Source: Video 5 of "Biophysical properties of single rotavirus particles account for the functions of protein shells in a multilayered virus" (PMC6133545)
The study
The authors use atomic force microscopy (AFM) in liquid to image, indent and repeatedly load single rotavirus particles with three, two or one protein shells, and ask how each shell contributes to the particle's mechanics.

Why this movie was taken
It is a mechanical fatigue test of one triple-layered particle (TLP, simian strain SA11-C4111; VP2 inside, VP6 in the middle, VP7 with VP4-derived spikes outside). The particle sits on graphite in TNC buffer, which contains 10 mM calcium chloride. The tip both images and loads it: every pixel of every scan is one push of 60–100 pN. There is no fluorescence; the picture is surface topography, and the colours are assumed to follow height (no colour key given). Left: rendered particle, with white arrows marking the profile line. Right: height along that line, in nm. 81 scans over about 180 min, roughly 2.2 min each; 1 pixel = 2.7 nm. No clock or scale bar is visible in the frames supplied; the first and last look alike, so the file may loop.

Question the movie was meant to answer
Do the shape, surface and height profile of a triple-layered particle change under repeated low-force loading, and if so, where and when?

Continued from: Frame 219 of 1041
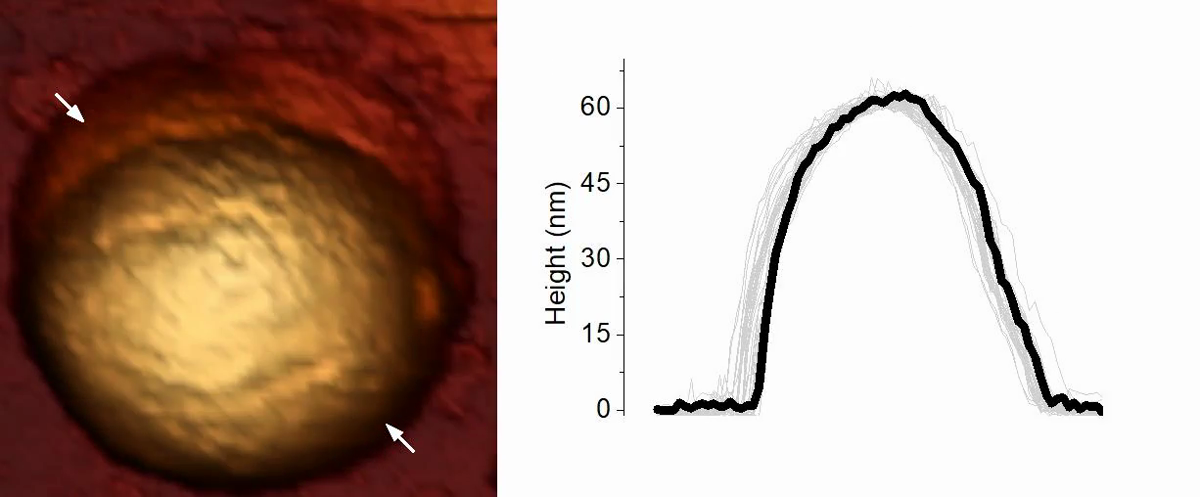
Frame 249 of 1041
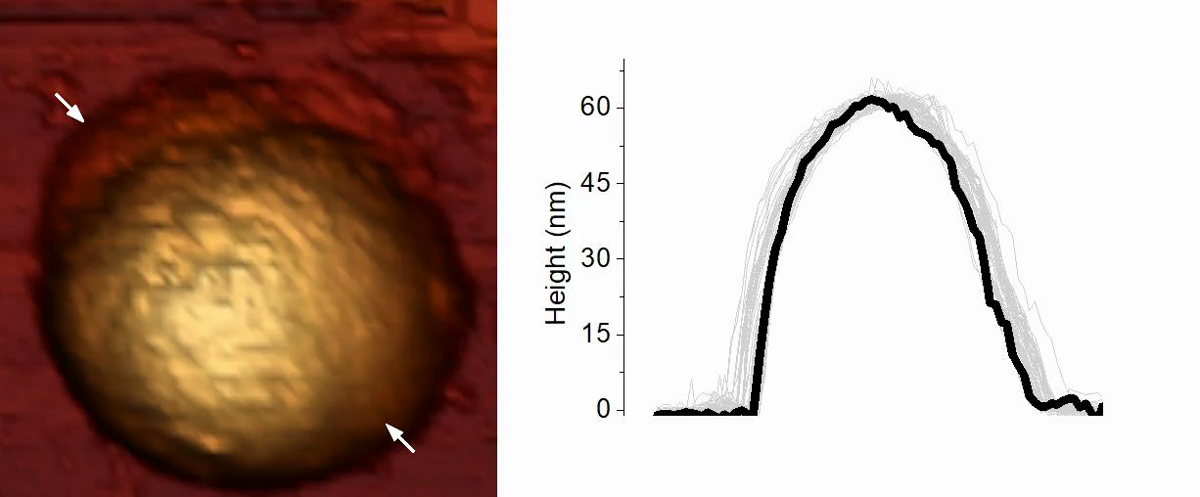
The outer coat now gives its best candidate so far for local failure, while the shells beneath keep carrying the load. Within probably seven scans, about 15 minutes, an abrupt 5–6 nm drop recurs at nearly the same point on the far crown through the middle of the interval, and the peak stays near 63 nm. Just before the newest scan a second step appears on the near side, so a raised cap stands between two edges. In the newest scan the cap's far part is about 5 nm lower, the drop is gone and the peak is about 61.8 nm. The long-standing near-crown ledge also loses its usual outline, broken into small blocks.

This sequence would fit VP7 trimers, perhaps with VP4 spikes, loosening at an edge and then being swept away, but the step is somewhat taller than VP7 alone should give. Because the whole crown changes at once and the far flank draws in by a few nanometres, a changed tip or slight roll is at least as likely, and the loss must persist to count. My last note found no deep step in the profile; that no longer holds. The small bump low on the flank is weaker but still in place.

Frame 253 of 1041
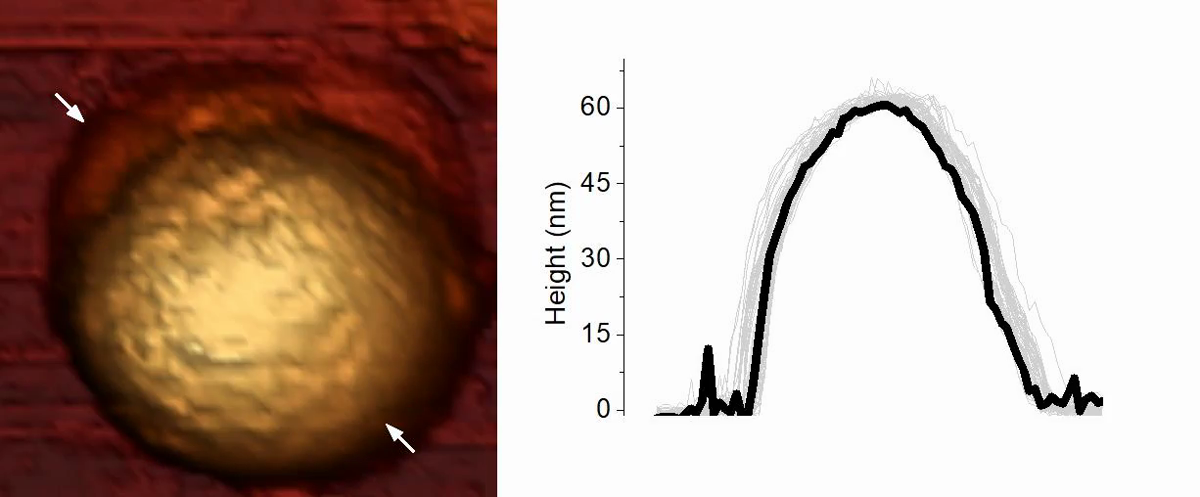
The outer coat does not regain the cap it seemed to lose, but the shells beneath are not yielding further. In what is probably one new scan, the abrupt far-crown drop stays absent and the profile is a smooth, more even dome. Its peak is about 60.5 nm, a nanometre lower but within earlier scatter. The upper far crown is slightly higher and the shoulder below it slightly lower. The whole outline shifts sideways again, and the graphite features appear to move most of the way with it, so this is mainly drift rather than a slide. A small roll or tip change still competes with VP7 loss, and one scan does not settle it.

Peaks of about 12 and 6 nm now stand on the graphite on either side of the particle, with streaks along the scan direction. The streaks cross bare graphite too, so unstable tip contact is the simpler cause, though protein freed from the coat and dragged by the tip could also do this. The low flank bump remains visible and moves with the outline, as bound protein there would.

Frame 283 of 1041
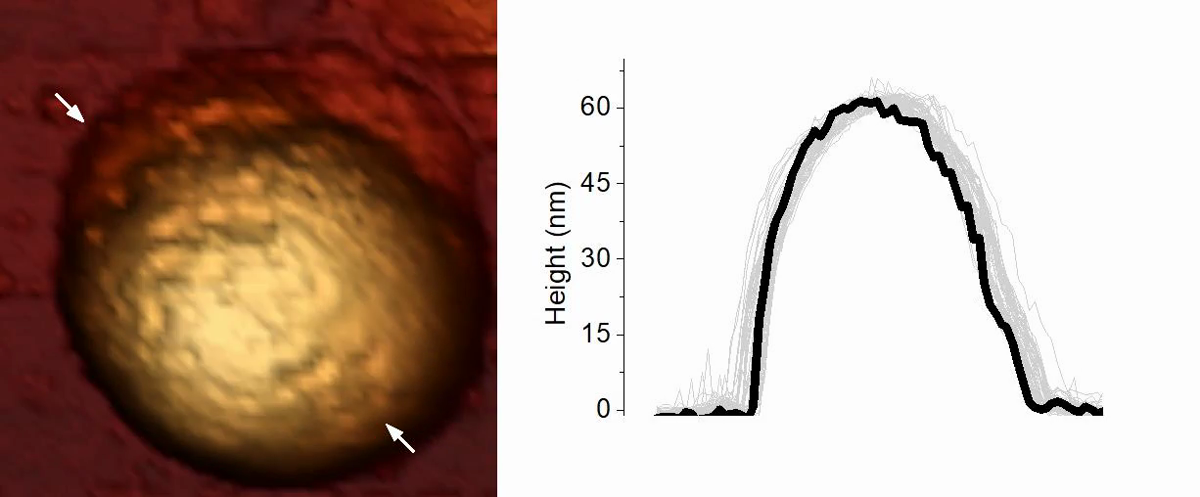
The triple-layered particle takes probably seven more scans, about 15 minutes of pushing, and the outer surface it had before the disturbance comes back. In the first of these scans the raised block with its dark edge reappears on the near crown, in much the same form and place as before, and it stays in every scan, rougher in the last. Swept-away coat should not rebuild, so the earlier break-up of the crown was probably mostly altered tip contact, and I read the cap loss too strongly as coat failure. The ledge itself, surviving that episode, is more likely to belong to the particle, as locally loosened VP7 or held spikes, or to its shape under this tip.

The peak creeps from about 60.5 to 61.5 nm, so the previous nanometre drop was not lasting compaction. An abrupt 6 nm drop returns below a 57 nm far shoulder in the newest scan. Similar stair-like breaks run down that flank; uneven tip contact from one scan line to the next could make them, whereas stacked protein layers should not.

The low flank bump finally fades, leaving a smooth outline, as if protein held there had moved or left. The 12 nm graphite peak is gone at once, though peaks of up to 8 nm return briefly. A low bump of about 4 nm at the far foot recurs, then shrinks, possibly adsorbed protein but not identifiable as shed VP7.

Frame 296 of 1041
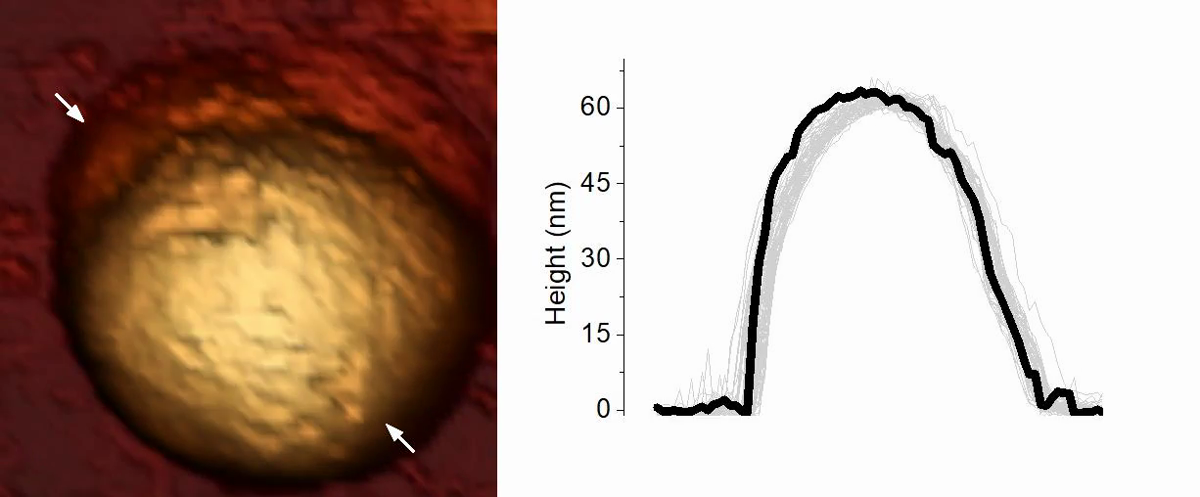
The triple-layered particle takes probably three more scans, about 7 minutes of pushing, and still shows no thinning. Its peak rises in steps from about 61.5 to 63.5 nm, back within the range of the first trace, while the near flank fills outward by a few nanometres. Worn shells would not regain height, so a slight roll or changed tip contact fits better.

A dark notch beside a raised block stays on the far crown in every scan, changing shape and creeping outward. It is a good candidate for displaced spike or locally loosened VP7, but the nearby abrupt profile drop of about 5–6 nm weakens in the middle scan and returns, so a lasting gap is not shown. The near-crown ledge keeps its place and form in all three scans; part of its edge follows the scan direction, which keeps tip adhesion possible.

The bump at the far foot grows again to about 4 nm, possibly adsorbed protein of unknown origin.

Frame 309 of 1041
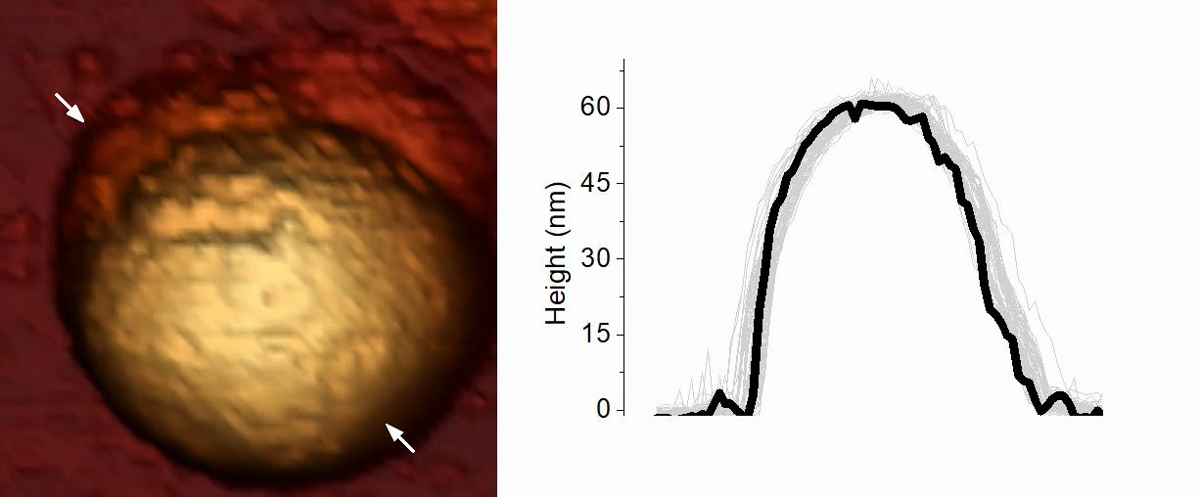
The triple-layered particle takes probably three more scans, about 7 minutes of pushing, with its outer surface disturbed at the crown but its shells still intact. The peak goes from about 63.5 to 62, 62.5 and then 61 nm, within earlier scatter. Both flanks draw in by a few nanometres, but such shifts have reversed before, so a small roll, slide or changed tip contact is likelier than wear.

The near-crown ledge sharpens over the last two scans into a longer raised band with a dark edge, and a notch of about 2–3 nm opens in the newest profile, probably where the line crosses it. Loosened VP7 or displaced spikes could do this, but the edge still follows the scan direction and the notch is one scan old.

The notched block on the far crown fades, so I rated it too highly as displaced protein. The nearby profile drop nevertheless recurs in steps, which keeps uneven tip contact likely there.

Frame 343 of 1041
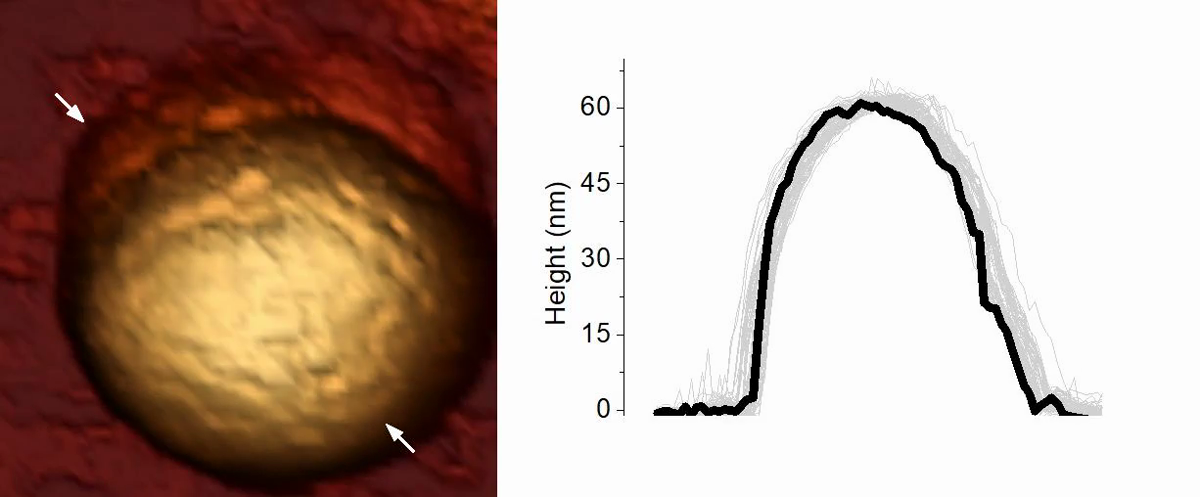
The triple-layered particle takes about eight more scans, some 17 minutes, and its shells show no progressive failure. Its peak wanders between about 60 and 62 nm, ending near 61 nm, with little change in base width. The near-crown notch shrinks to about 1 nm and reappears only intermittently, so it was not the start of a deepening gap.

The raised band beside the summit stays in place throughout, and the relief of the whole crown now repeats from scan to scan more closely than at any earlier time. The band's straight edge breaks up and part becomes a lobed plate, softer in the newest scan. An edge that keeps its place without simply following the scan direction makes tip adhesion alone less convincing than I suggested. Bent VP4 spikes or locally loosened VP7 could be held there, as a disturbance that neither spreads nor deepens.

Over the last three scans, the flank beyond the summit shows clearer, slanting lumps, perhaps coat relief seen with a changed tip contact. An abrupt fall from about 35 to 21 nm recurs below the far shoulder. It is too tall for one protein layer and lies where tip shape dominates.

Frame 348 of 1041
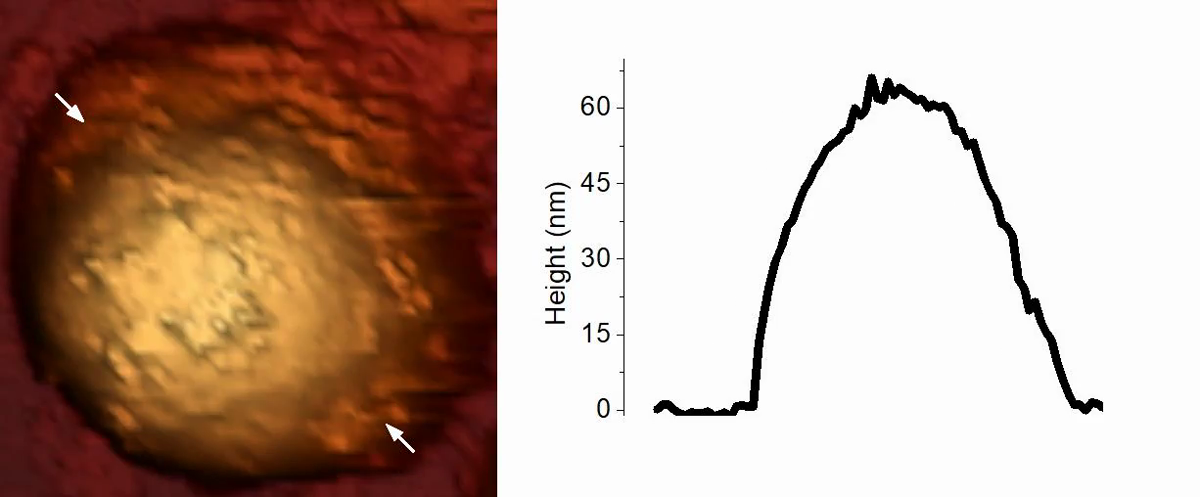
The particle has not recovered or changed in one scan: the movie has restarted. The accumulated earlier profiles vanish, and the picture and trace match the opening ones, with the same sharp 66 nm bumps, rough crown and shoulder near 20 nm. The previous frame therefore shows the end of the roughly 180-minute test.

Comparing end with start, the triple-layered particle survives about 81 scans without collapse or a clear loss of a protein shell. Its crown finishes near 61 nm, against about 62–64 nm initially beneath the sharp bumps. The last profile is also roughly a tenth narrower, mainly on the far side. That narrowing built up in small steps: about half in the first 20 minutes, the rest mostly between about 85 and 130 minutes. Loss of loosely held spikes or coat protein could contribute, as could a roll, a shifted line or a wearing tip. Another lasting difference is the raised ledge on the near crown, present for more than half of the test but absent at the start. It marks a local disturbance, not a failure, so calcium-bound VP7 probably largely held its contacts.

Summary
The triple-layered rotavirus particle carries its genome inside VP2, VP6 and VP7 shells; calcium bound between VP7 subunits should hold the outer coat together in this buffer (PMC6258952). Each tip contact briefly loads that stack. Over about 81 scans (180 min), the particle stayed a continuous dome. Its summit stayed mostly at 60–63 nm, with a scatter of up to 2.5 nm between successive scans. During roughly the first 25 min, the sharp crown bumps and rough patch disappeared, the lumpy far flank smoothed and the particle narrowed by about 6%, probably as loosely held spikes or adsorbed protein moved or left. From about 75–80 min a raised ledge with a dark edge formed on the near crown. At about 120–130 min a step of 5–6 nm bounded a raised cap, which then vanished while the whole crown relief was scrambled for a scan or two. The ledge then came back in the same place and stayed to the end, near 61 nm. The movie restarts at frame 348; its later repeats are not further loading.

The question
Partly answered. The overall shape lasts: no collapse or clear shell loss appears, and the summit falls only 1–3 nm below the opening crown, excluding its 66 nm bumps. The surface and width do change. Frame 1 is rough and broad; by frame 48 the flank is smooth and the far side has drawn in. Frame 150 still has its full height but has not regained the width. A second, similar narrowing comes between about 85 and 130 min, so the total is roughly a tenth. Frames 249 and 253 looked like the strongest candidate for coat damage, but the crown relief of frames 219–241 returned by frame 259. The lasting local change is the near-crown ledge. The jumps of the whole particle at frames 129 and 249–253 are largely shared by the graphite, so they are mainly drift. Roll, tip wear and a single profile line prevent a firm assignment to VP7 or VP4.

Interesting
First, the flank smooths and the particle narrows early. In the authors' movie of another triple-layered particle under harder pushing, tall spike-like bumps are mostly gone after a few scans and the height then holds near 65–67 nm. Flexible VP4 spikes may likewise be cleared here, though no distinct spikes are resolved. I am moderately sure of the change and unsure of its cause. Spikeless particles and anti-VP4 labelling after scanning would test it.

Second, the crown relief becomes reproducible: early marks wander, but the near-crown ledge persists for about 100 min without growing. VP7 could be loosened locally without leaving, or a spike could be trapped; a fixed tip or scan-direction effect is not excluded. A separate bump low on the flank also stayed in place for about 50 min and then faded. Confidence in the persistence is good, in the cause low. Rotating the scan, changing tips and lowering calcium would help.

Third, real failure looks different. In the authors' double-layered movie, a drop of about 8 nm stays and spreads and the particle falls from about 55 to 34 nm in 45 min; when calcium is withdrawn from a triple-layered particle, it sinks by over 10 nm and does not recover. Nothing like that happens here, which supports calcium-bound VP7 resisting fatigue. The particle is nevertheless about 10 nm below the known spike-free diameter from the start, probably flattened by adsorption or instantaneous compression. Imaging at several forces, extrapolating to zero, would separate these.

